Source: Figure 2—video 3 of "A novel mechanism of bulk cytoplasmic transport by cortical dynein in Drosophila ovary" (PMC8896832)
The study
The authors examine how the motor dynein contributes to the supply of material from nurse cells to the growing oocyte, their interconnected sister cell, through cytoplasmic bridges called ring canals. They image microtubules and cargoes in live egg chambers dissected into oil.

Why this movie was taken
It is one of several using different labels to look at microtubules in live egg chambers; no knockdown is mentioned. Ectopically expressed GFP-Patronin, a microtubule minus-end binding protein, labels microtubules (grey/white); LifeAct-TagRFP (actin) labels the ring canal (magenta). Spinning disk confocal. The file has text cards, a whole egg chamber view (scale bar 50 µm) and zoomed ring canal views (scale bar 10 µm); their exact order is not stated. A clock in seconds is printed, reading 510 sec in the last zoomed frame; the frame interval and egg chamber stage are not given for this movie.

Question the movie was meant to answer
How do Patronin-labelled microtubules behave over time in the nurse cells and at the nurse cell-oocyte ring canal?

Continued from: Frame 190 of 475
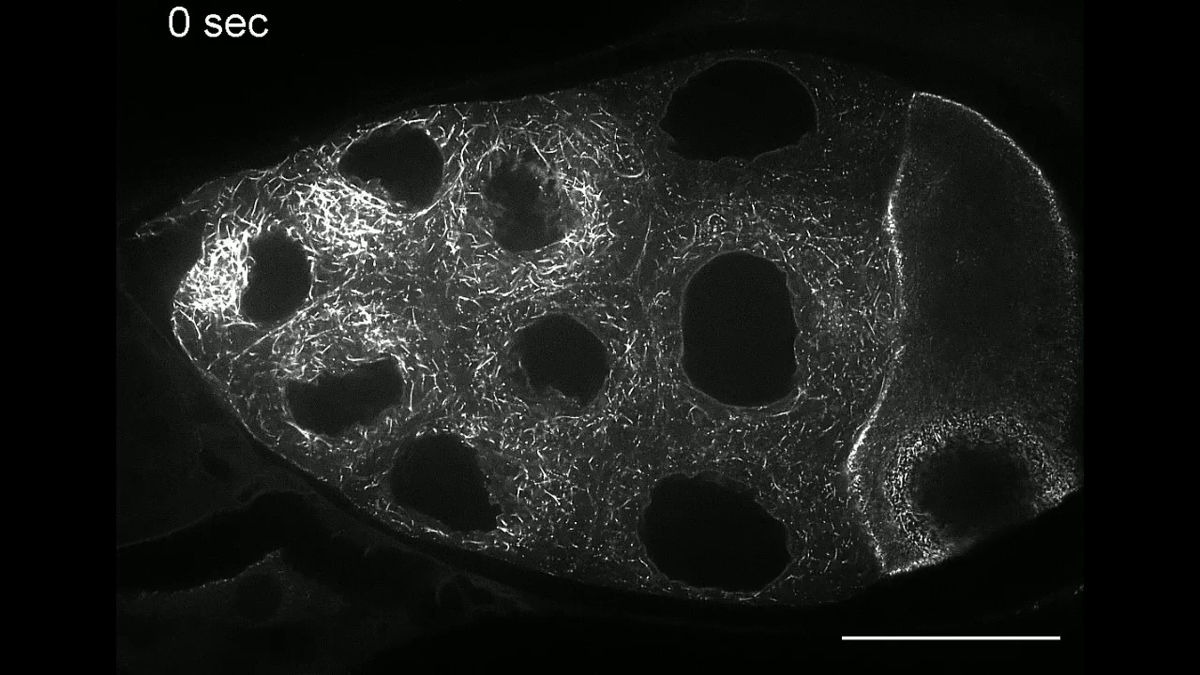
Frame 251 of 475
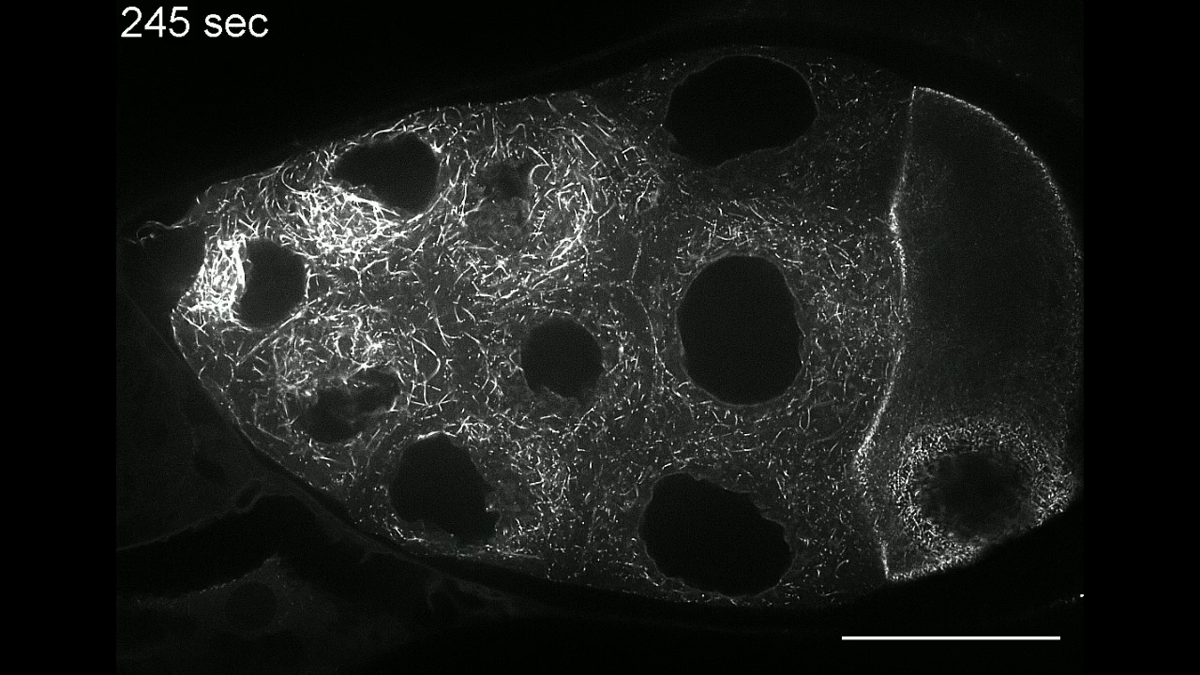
The nurse cells reshuffle their microtubules continuously rather than in one burst. Through this replay, which adds no new movement, many free filaments have left their starting places by 45 sec, when most nuclear outlines have barely changed, so focal drift alone is unlikely to explain it. Other filaments remain recognisable over the same time. That persistence means the network is not simply dissolving and reforming, but it does not show whether motors slide the filaments or flowing cytoplasm carries them.

By 150 sec the anterior cells show longer, more sinuous filaments, and such forms remain common at 245 sec. Filaments could be lengthening, joining end to end or bundling, but a changed optical section could also expose more of their length.

A plane shift probably does contribute: two anterior nuclei fill with hazy labelled cytoplasm by 150–200 sec and a central one becomes smaller and rounder, while the large posterior one does not shrink. The oocyte's cortical Patronin and halo remain, with no visible influx of filaments. The sequence then holds at 245 sec, so its final stillness is not arrest.

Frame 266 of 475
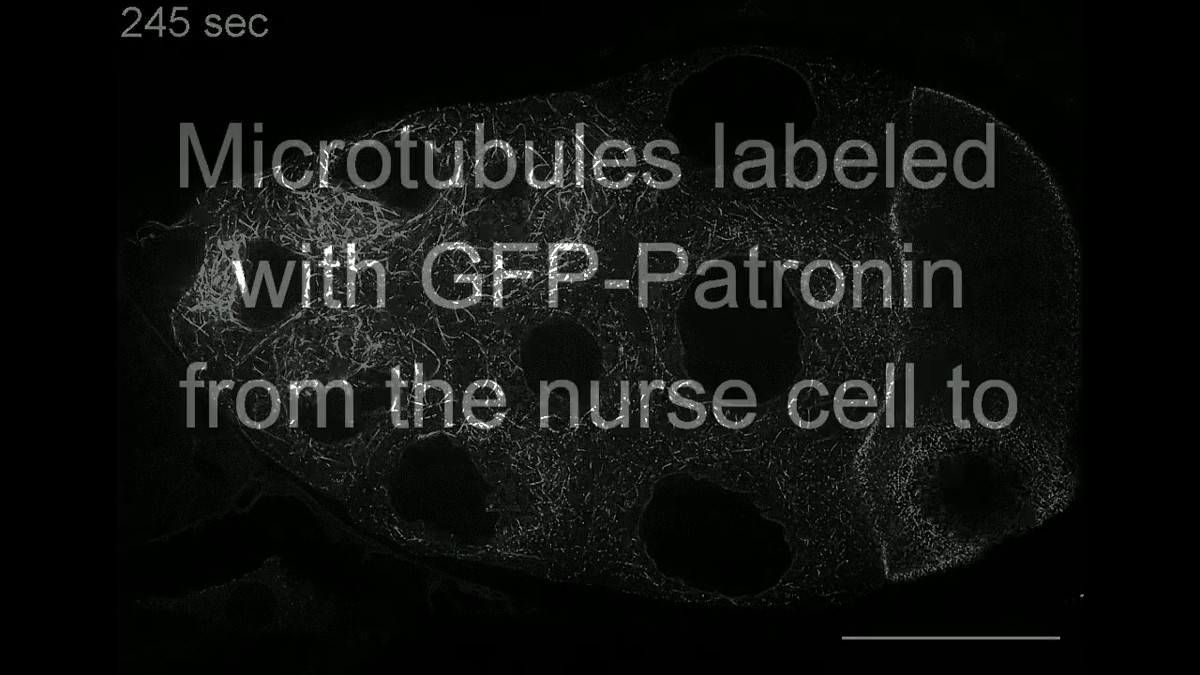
The egg chamber shows no new behaviour: the clock stays at 245 sec and every nurse cell filament holds its place while the next card dissolves over the tissue, so the dimming is not loss of Patronin or microtubules. The card, still incomplete, turns to movement from the nurse cell to, presumably, the oocyte.

The held view helps judge whether whole filaments could make that crossing. Against the scale bar, most resolvable Patronin-labelled stretches are a few micrometres long, with some curved ones in the anterior nurse cells exceeding ten. In other work, ring canals at about this stage are several micrometres wide, so such filaments could probably pass lengthwise without being disassembled, although longer ones might need to align or bend. This shows only that the crossing is feasible: the nurse cell–oocyte border reveals no identifiable canal here, and export remains unshown.

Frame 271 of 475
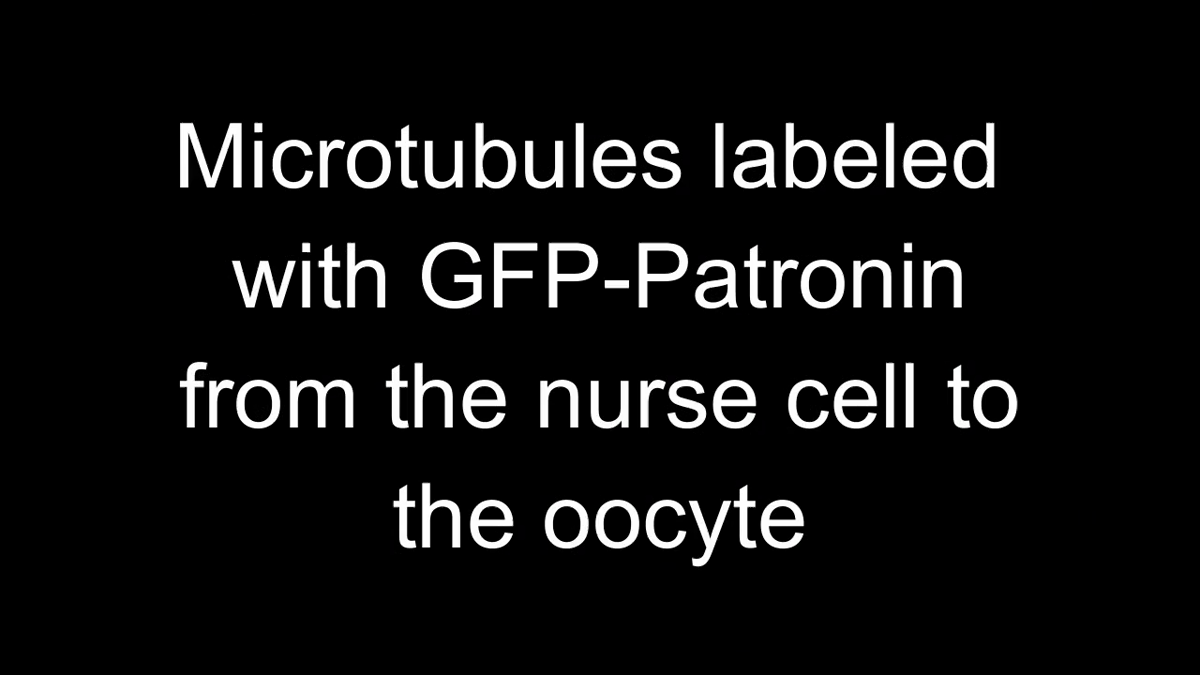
The nurse cells and oocyte show no new microtubule behaviour: the filaments stay fixed at 245 sec until the completed card replaces them. The card confirms that the oocyte is the intended destination, but the crossing remains untested.

If nurse cells do export filaments, the nearly filament-free oocyte interior seen earlier needs explaining. Arrivals could be rare, stay near the canal, lie outside that optical section, or lose their Patronin or depolymerize after entry, so an empty interior does not exclude transfer.

Polarity offers a further clue. Anchored dynein, stepping toward a minus end, would drive a filament with its plus end leading and its minus end trailing. Plus-end-directed kinesin would do the reverse, while flow should show no fixed preference. Because ectopic Patronin seems to coat long stretches here, it may not reveal which end leads, so the coming views can probably establish passage more readily than its motor.

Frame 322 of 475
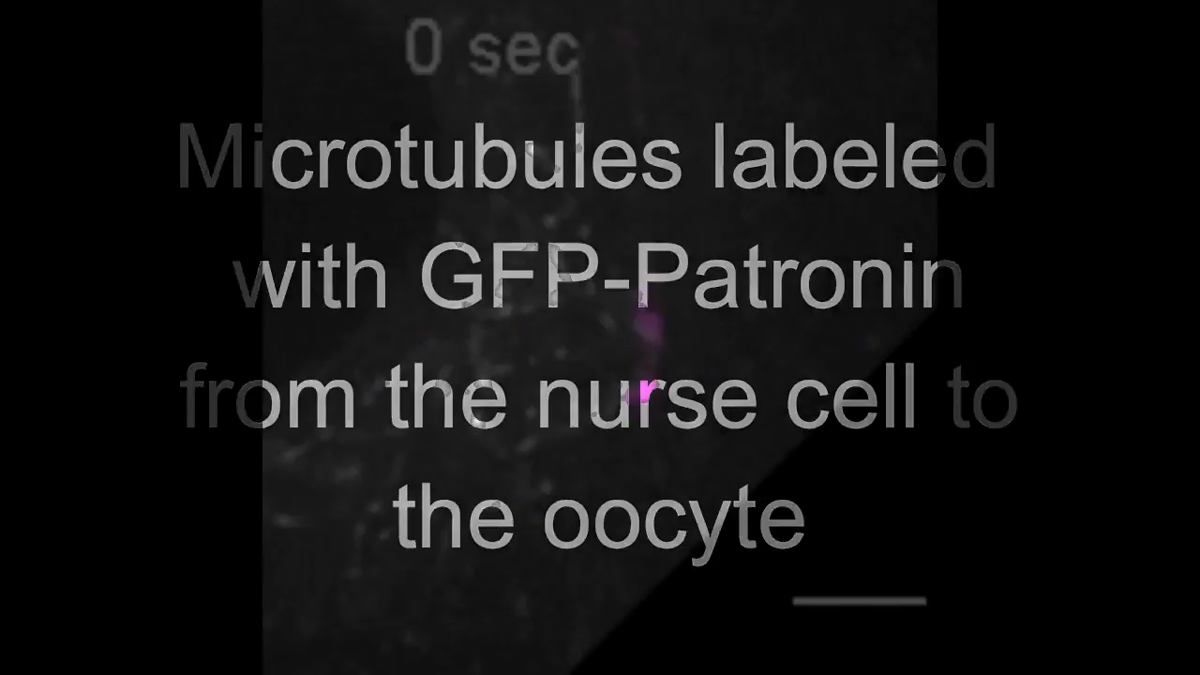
The germline's ring canal comes into view for the first time, with LifeAct-TagRFP marking two actin-rich patches that are probably opposite sides of the rim cut in section. Their centres lie roughly 5 µm apart by the 10 µm bar, so the opening fits the earlier estimate that filaments a few micrometres long could pass lengthwise. Fainter actin signal between the patches suggests that the section cuts the ring somewhat obliquely.

Patronin-labelled dots and short filaments lie mostly on one side of the canal, while the other side looks dark and sparse. That contrast matches the filament-rich nurse cells and nearly empty oocyte interior seen earlier, so the sparse side is probably the oocyte, though the view is still too faint to settle cell identity.

The clock reads 0 sec and the card still overlies the canal, so the emerging signal is only the dissolve; no filament has yet been shown moving or crossing.

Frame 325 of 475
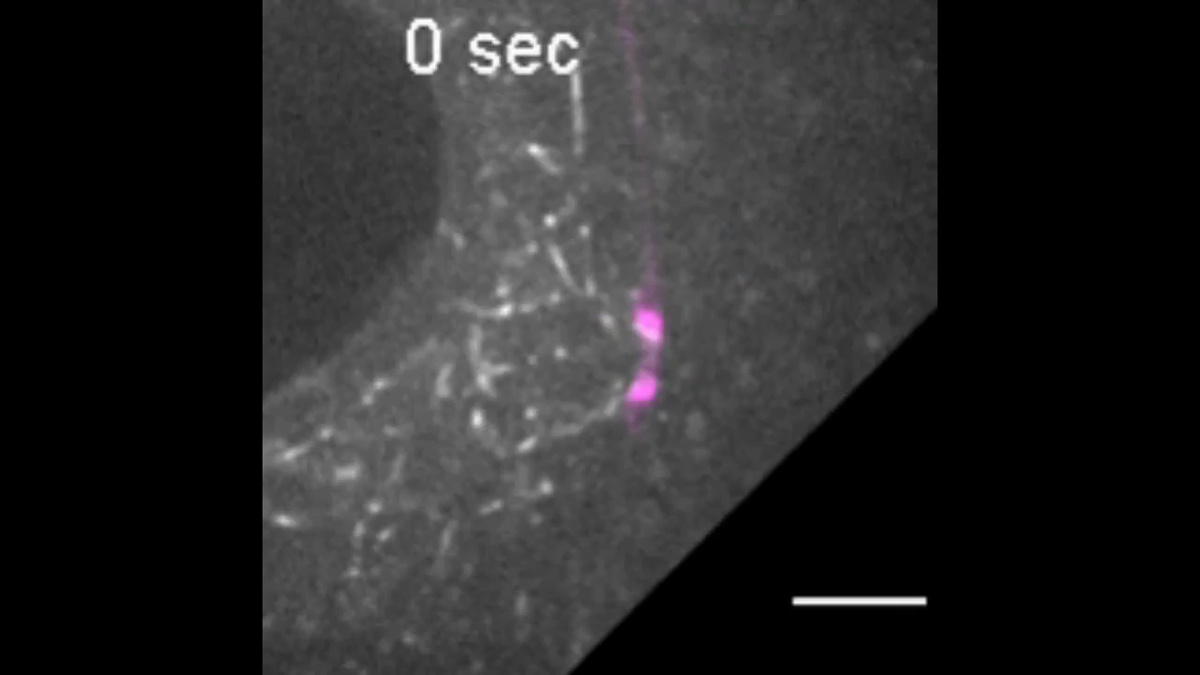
The nurse cell holds a loose network of short Patronin-labelled filaments and dots between its large, label-excluding nucleus and the ring canal, now clear at 0 sec. A thin LifeAct line continues from the canal along one side, probably cortical actin at the border with the neighbouring cell. Beyond it, that cell has almost no resolvable filaments, strengthening its identification as the oocyte. However, its cytoplasm is not dark as the earlier note said: it carries an even Patronin haze, perhaps unbound protein or out-of-focus filaments, so haze there cannot count as export.

Some nurse cell filaments curve around a sparser area about 10 µm across at the canal's mouth, and one reaches close to the lower rim. None clearly spans the opening. This arrangement could reflect filaments being drawn toward the canal or bending around unlabelled organelles, but the clock has not advanced, so no movement is shown.

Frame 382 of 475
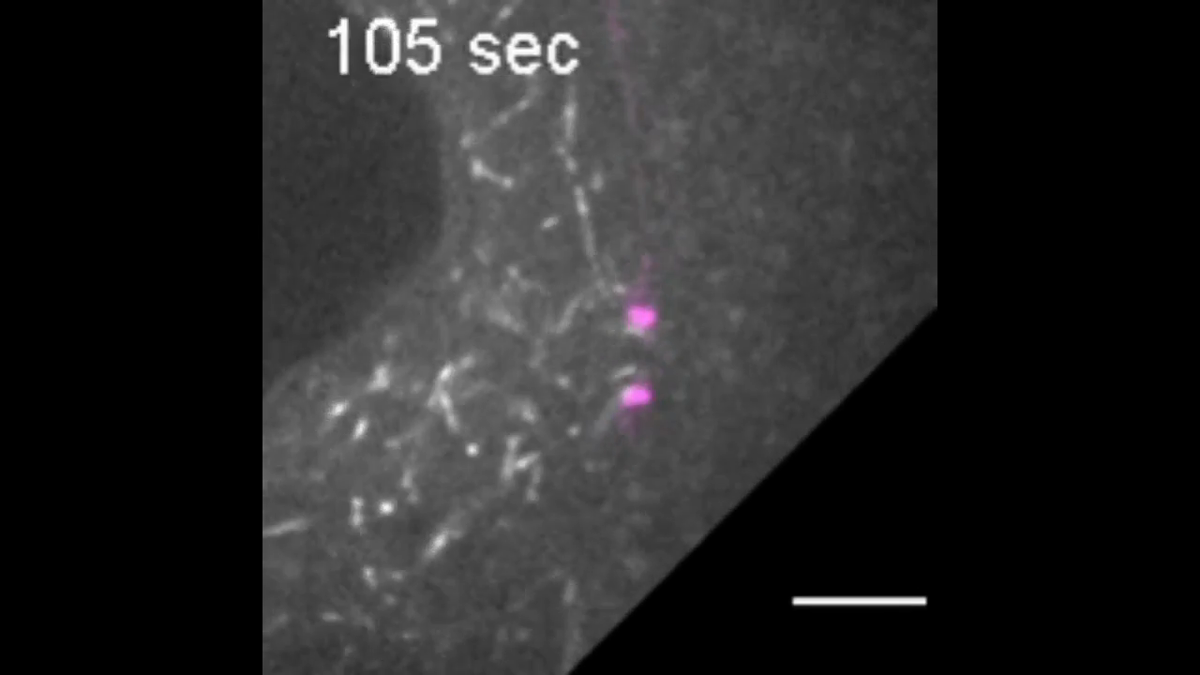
The nurse cell passes Patronin-labelled microtubule pieces through the canal into the probable oocyte. Followed at 15 sec steps, a piece 1–2 µm long lies about 3 µm inside the nurse cell at 75 sec, reaches the LifeAct-marked plane near the lower rim at about 135 sec and is nearly 3 µm beyond it by 210 sec, advancing at about 0.05 µm/sec. A second slips along the upper rim more slowly, from about 3 µm inside at 0 sec to about 1 µm past by 195 sec. Each moves farther than its own length without a matching extension, which favours transport of the filament, by motors or flow, over growth at one end. No labelled piece is seen crossing back.

These are movements relative to the canal, which itself drifts less than 2 µm. Once through, the first piece turns along the oocyte side of the rim and lingers within about 3 µm for minutes, and blurred spots appear nearby, so arrivals do not quickly fill the oocyte interior. A filament tract along the nurse cell border toward the upper rim recurs through about 465 sec, perhaps held by the cortex.

The clock then restarts, so 105 sec is a replay, not reversal. The rim patches' spacing varies between roughly 5 and 6 µm, probably a changing section of the ring.

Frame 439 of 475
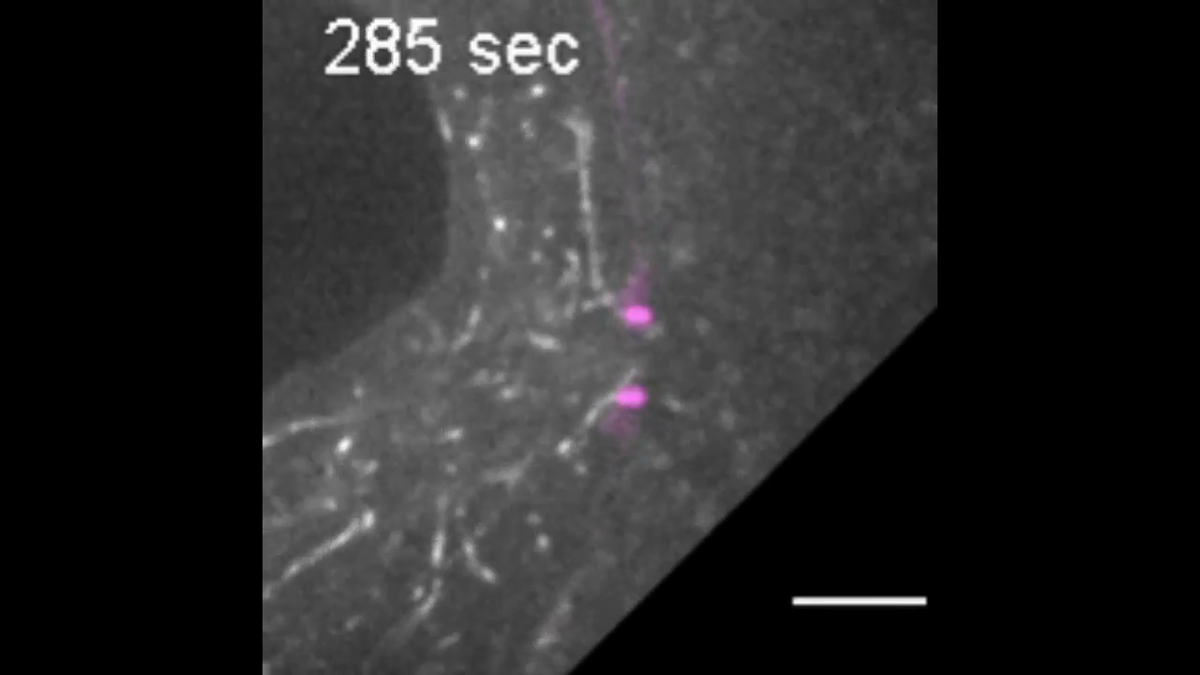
The nurse cell sends microtubules along the canal's edges but also through its middle. The replay runs to 510 sec before restarting, and placed in clock order it repeats the crossings already seen rather than adding new ones. A Patronin-labelled filament lies against the lower rim at nearly every time point, while at 195–210 sec a separate curved filament spans the middle of the opening.

At 285 sec a filament about 7 µm long bends around the lower rim with its tip at the canal plane. The short piece 2–3 µm beyond it in the oocyte is probably the one that crossed earlier, still lingering near the rim. Bending around the rim suggests passage or entrapment there, and motors anchored near the cortex could guide it, but flow squeezed through the opening could do the same.

Deeper in the nurse cell, the filament pattern also changes: a sinuous filament over 10 µm long at 210 sec cannot be matched at 330 sec, though movement, turnover or loss from the focal plane could each explain this. In the oocyte, labelled spots stay mostly near the canal, and no clear filament population builds up farther in.

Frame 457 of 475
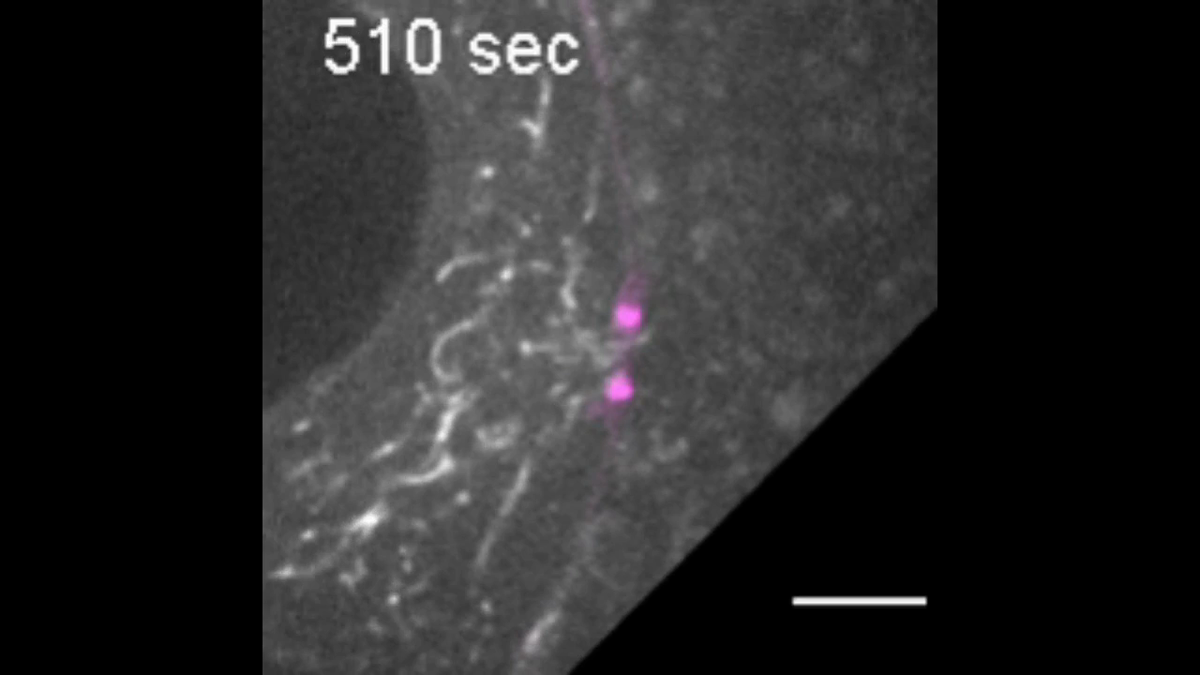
The nurse cell's lower-rim filament reaches on into the oocyte. Between 285 and 315 sec its tip advances about 2 µm past the canal plane and bends around the rim, while its nurse cell end barely moves, so lengthening or a second filament sliding along it could explain this as well as sliding of the whole. From 330 sec the tip appears as a separate spot and stays 2–3 µm beyond the plane until about 405 sec, which could be a broken or freed end, or a filament whose middle has left focus. The rest remains at the rim as a shortening stub until about 480 sec.

Deeper in the nurse cell, Patronin-labelled filaments align from about 405 sec into a tract of roughly 15–20 µm toward the canal region. It remains recognisable through 480 sec and is kinked by 510 sec. Kinking suggests compression, as when motors push filaments against resistance, though flow could also bend them.

By 495–510 sec filaments also converge on the upper and middle parts of the opening, one reaching just past the rim, so the route is not fixed. The border tract beside the upper rim is wavy and broken by then; a slight focal shift probably contributes, since the LifeAct rim changes too. The oocyte keeps only small spots and short pieces near the canal, so material enters without visibly building a filament network.

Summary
The nurse cells and oocyte are sister germ cells joined by actin-lined ring canals, through which nurse cells supply the oocyte. GFP-Patronin shows separate, often curved microtubules throughout nurse cell cytoplasm, densest in the anterior cells. The oocyte instead concentrates Patronin at its cortex and around its probable nucleus.

In the whole egg chamber (0–245 sec, 5 sec steps), nurse cell filaments rearranged continuously. The pattern lost most of its resemblance to the start over about a minute, although cell borders barely moved and some filaments stayed recognisable for longer. Some nuclear sections shrank, so slight focal drift or nuclear movement probably contributed.

At the ring canal (0–510 sec, 15 sec steps), short filaments passed through a LifeAct-marked opening about 5–6 µm across. One moved from about 3 µm inside the nurse cell at 75 sec to nearly 3 µm beyond the canal plane at 210 sec, about 0.05 µm/sec. A second crossed more slowly along the upper rim. From 285 to 315 sec another filament's tip advanced about 2 µm into the oocyte around the lower rim. A tract leading toward the canal was visible from about 405 sec and was kinked by 510 sec. Arrivals stayed mostly near the canal. Clock restarts were replays.

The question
The movie answers the question for a few filaments. Nurse cell microtubules are not a fixed network: they move throughout 0–245 sec (frames 133–251), without an obvious shared direction. At the canal the direction is clearer: at least two labelled pieces can be followed from nurse cell to oocyte (frames 325–349), and none is seen crossing back. Their steady displacement without matching growth favours transport of whole filaments over turnover. Few events and one focal plane leave the net rate unknown, and no filament population builds up deeper in the oocyte. Motor sliding and flow remain hard to separate. Without a knockdown here, the motion cannot be assigned to dynein; a companion movie of the study, in which dynein heavy chain RNAi leaves photoconverted nurse cell microtubules largely in place, bears on that.

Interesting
1. Anterior nurse cells pack filaments into mats beside their nuclei, while those bordering the oocyte have shorter, sparser ones (frames 133, 190). Nurse cells may regulate microtubules by position. I am confident of the pattern here, but not its cause, since expression and focal depth could differ. Z-stacks with endogenously tagged Patronin and a tubulin label would test this.

2. The oocyte receives labelled pieces, yet they linger within a few micrometres of the canal (frames 346–366) and its interior has few resolvable filaments (frame 190). Arrivals may be captured near the border, lose Patronin or depolymerise. The lingering is clear; its cause is a guess. Photoconverting nurse cell tubulin and following it after entry would test it.

3. Filaments bend around the canal's lower rim (285–315 sec, frames 439–441), and the approaching tract kinks by 510 sec (frame 457). Motors may push filaments against resistance; I am moderately sure of the bending, unsure of the force. Faster imaging of photoconverted microtubules alongside inert flow tracers, with acute dynein or kinesin-1 inhibition, could separate sliding from flow.

